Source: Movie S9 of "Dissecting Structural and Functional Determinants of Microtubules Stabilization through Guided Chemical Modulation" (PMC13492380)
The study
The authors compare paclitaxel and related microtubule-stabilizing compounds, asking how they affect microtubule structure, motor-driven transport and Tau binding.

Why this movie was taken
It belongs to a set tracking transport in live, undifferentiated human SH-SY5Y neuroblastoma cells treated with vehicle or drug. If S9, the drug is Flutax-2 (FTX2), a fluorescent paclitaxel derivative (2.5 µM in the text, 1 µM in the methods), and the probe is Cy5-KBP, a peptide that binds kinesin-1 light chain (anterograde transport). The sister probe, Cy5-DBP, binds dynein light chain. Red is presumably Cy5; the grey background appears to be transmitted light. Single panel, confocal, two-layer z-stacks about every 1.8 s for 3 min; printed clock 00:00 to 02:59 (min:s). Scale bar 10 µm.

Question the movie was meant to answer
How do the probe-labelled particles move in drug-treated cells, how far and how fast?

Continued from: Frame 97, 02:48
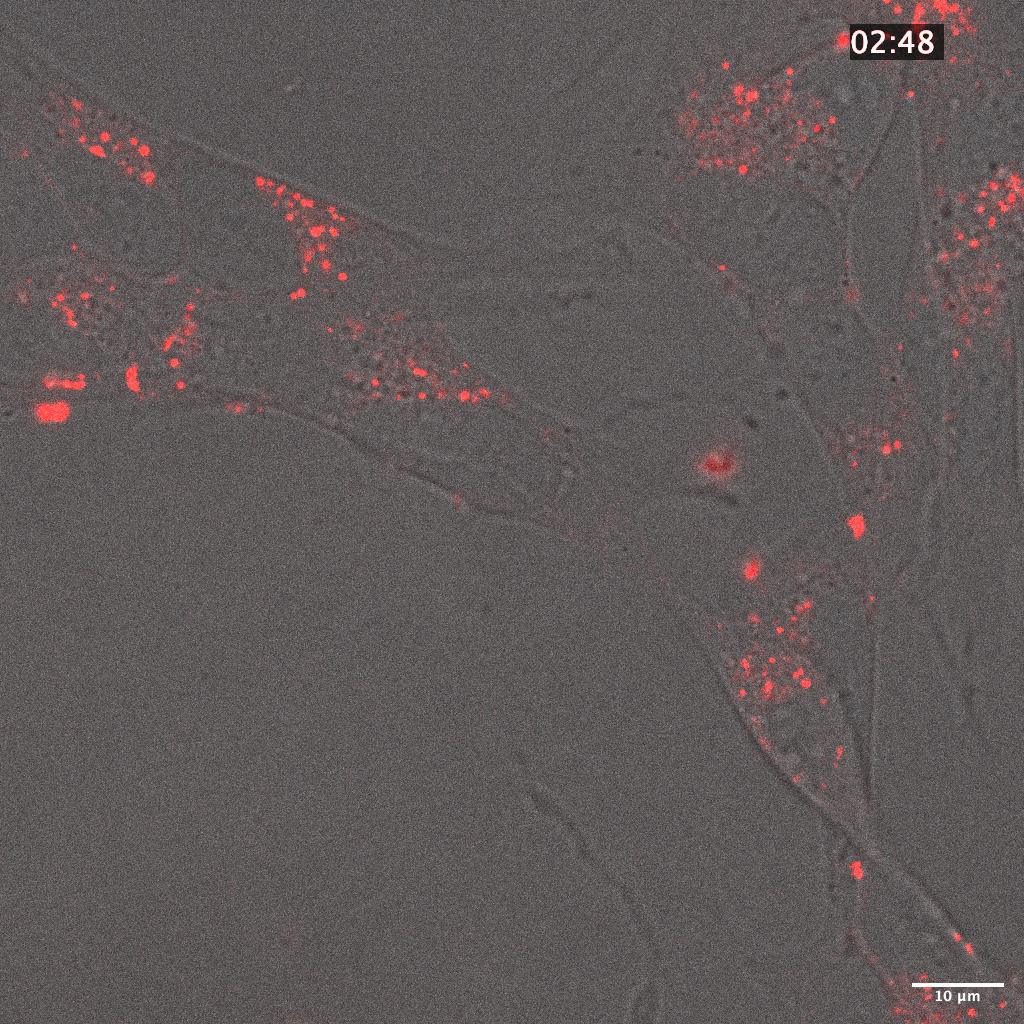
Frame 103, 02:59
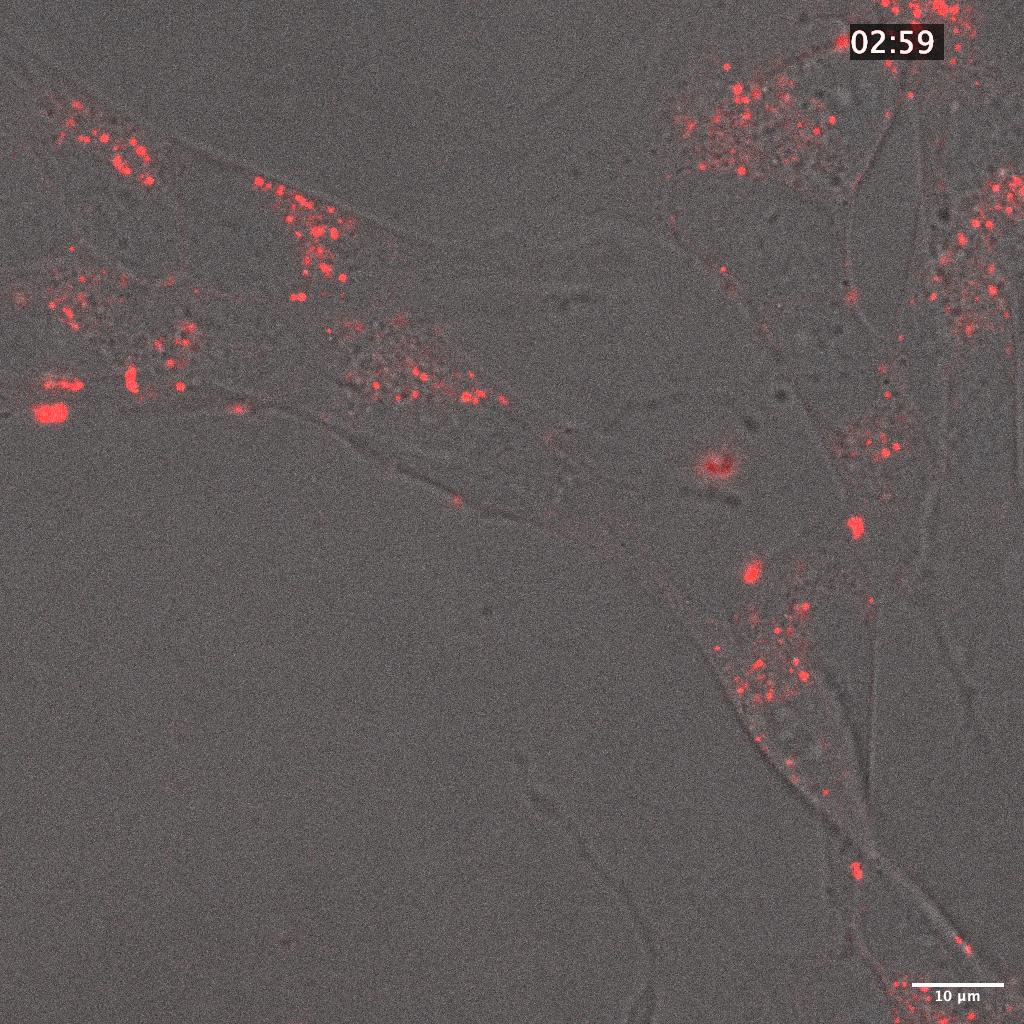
The upper-left cell ends the movie with another short burst. One elongated vesicle in its cluster barely moves until about 02:52, stretches out by 02:56, then shifts toward the cluster's lower end, ending about 3 µm from its starting place. Most of that comes in the last five seconds, at roughly 0.5 µm/s, which suits a motor pull after a stall. In reconstituted transport, vesicles lengthen when opposing motors pull at once, often before reversing (PMC10662051), so the stretch may show such tension; two vesicles parting unresolved could look the same, and crowded neighbours leave some doubt about identity.

In the central cell of the left-hand group, the inward-creeping vesicle settles about half a micrometre nearer the cluster, while the outermost one hardly moves. The left-hand cell's slanted row breaks into separate spots, suggesting chance alignment rather than a shared track.

The body in the narrow process has stayed within about 0.7 µm throughout. Over three minutes, the cells mostly show local motion, with bursts of a few micrometres in both directions; whether the drug shortens runs requires vehicle-treated cells.

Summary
These neuroblastoma cells gather most of the probe into vesicle-like bodies, probably endolysosomes, clustered in their cell bodies. In other work, kinesin and dynein pull such cargo in opposite directions along microtubules, so pauses and reversals are common (PMC9452499, PMC10662051). Here most vesicles jostled locally for three minutes and the clusters persisted from 00:00 to 02:59, while a few made stop-and-go moves. A vesicle in the central left-hand cell went about 2 µm outward by 00:22; one at nearly the same place ran about 3.4 µm back between 00:40 and 00:43. One in the upper-left cell covered about 3 µm between 00:44 and 00:56. At the small cell's edge, a vesicle shuttled over the same 1.5 µm from 00:52 to 01:18, and two vesicles parted abruptly around 02:03. The lower-right cell gave the longest run, about 5 µm inward from 01:40 to 01:48, and the left-hand cell one of about 4 µm from 02:15 to 02:27. Bursts, stalls and reversals suit motors working against tethers, crowding or opposing motors. Focus changes ended many tracks, and debris drifted outside the cells.

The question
The movie answers this partly. Most probe-bearing particles stay within a micrometre or two, and the better-followed moves cover about 2–5 µm, averaging roughly 0.2–0.9 µm/s. The best evidence is at 00:14–00:22, 00:40–00:43, 00:44–00:56, 01:40–01:48, 02:04–02:10 and 02:15–02:27. Single steps exceed 1 µm/s at 01:45–01:47 and, with less certain identity, near 02:03. Moves go both outward and inward, so the probe does not by itself mark one-way kinesin transport; local microtubule polarity is unknown. The thin focal slice and 1.8 s sampling make run lengths minimum values and can hide fast runs. In the companion movie that file order identifies as the vehicle control, motion is also mostly local: directed moves above 1.5 µm fill about 3% of nine-second track segments there and 2% here. With one field of each, and different magnifications, no drug effect can be inferred.

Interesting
The body in the narrow process stays within about 0.7 µm from 00:00 to 02:59, although a small vesicle travels nearly 3 µm along the branch below it at 01:40–01:45. It could be anchored cargo or an aggregate; a track blocked along the whole branch is less likely. Its immobility is certain; the cause is not. Imaging it with tubulin and membrane markers, then bleaching it to test exchange, would help.

The small cell's edge vesicle reverses repeatedly within one short stretch at 00:52–01:18. Alternating kinesin and dynein, an elastic tether, or two vesicles alternating in focus could each do this, so I am moderately unsure. Faster volumetric imaging, with kinesin or dynein inhibited in turn, would separate them. Strands 2–3 µm long that gather or split, as at 00:00–00:10, 00:31–00:35 and 02:18–02:25, may be tubules under tension and need a membrane marker.

The probe stays punctate and clustered, with little diffuse signal. Much of it may be trapped inside endolysosomes rather than bound to kinesin light chain on their surface; this is plausible but untested here. Lysosomal co-labelling, a non-binding peptide and light-chain knockdown would show whether the movement reports kinesin-bound probe or simply general vesicle traffic.

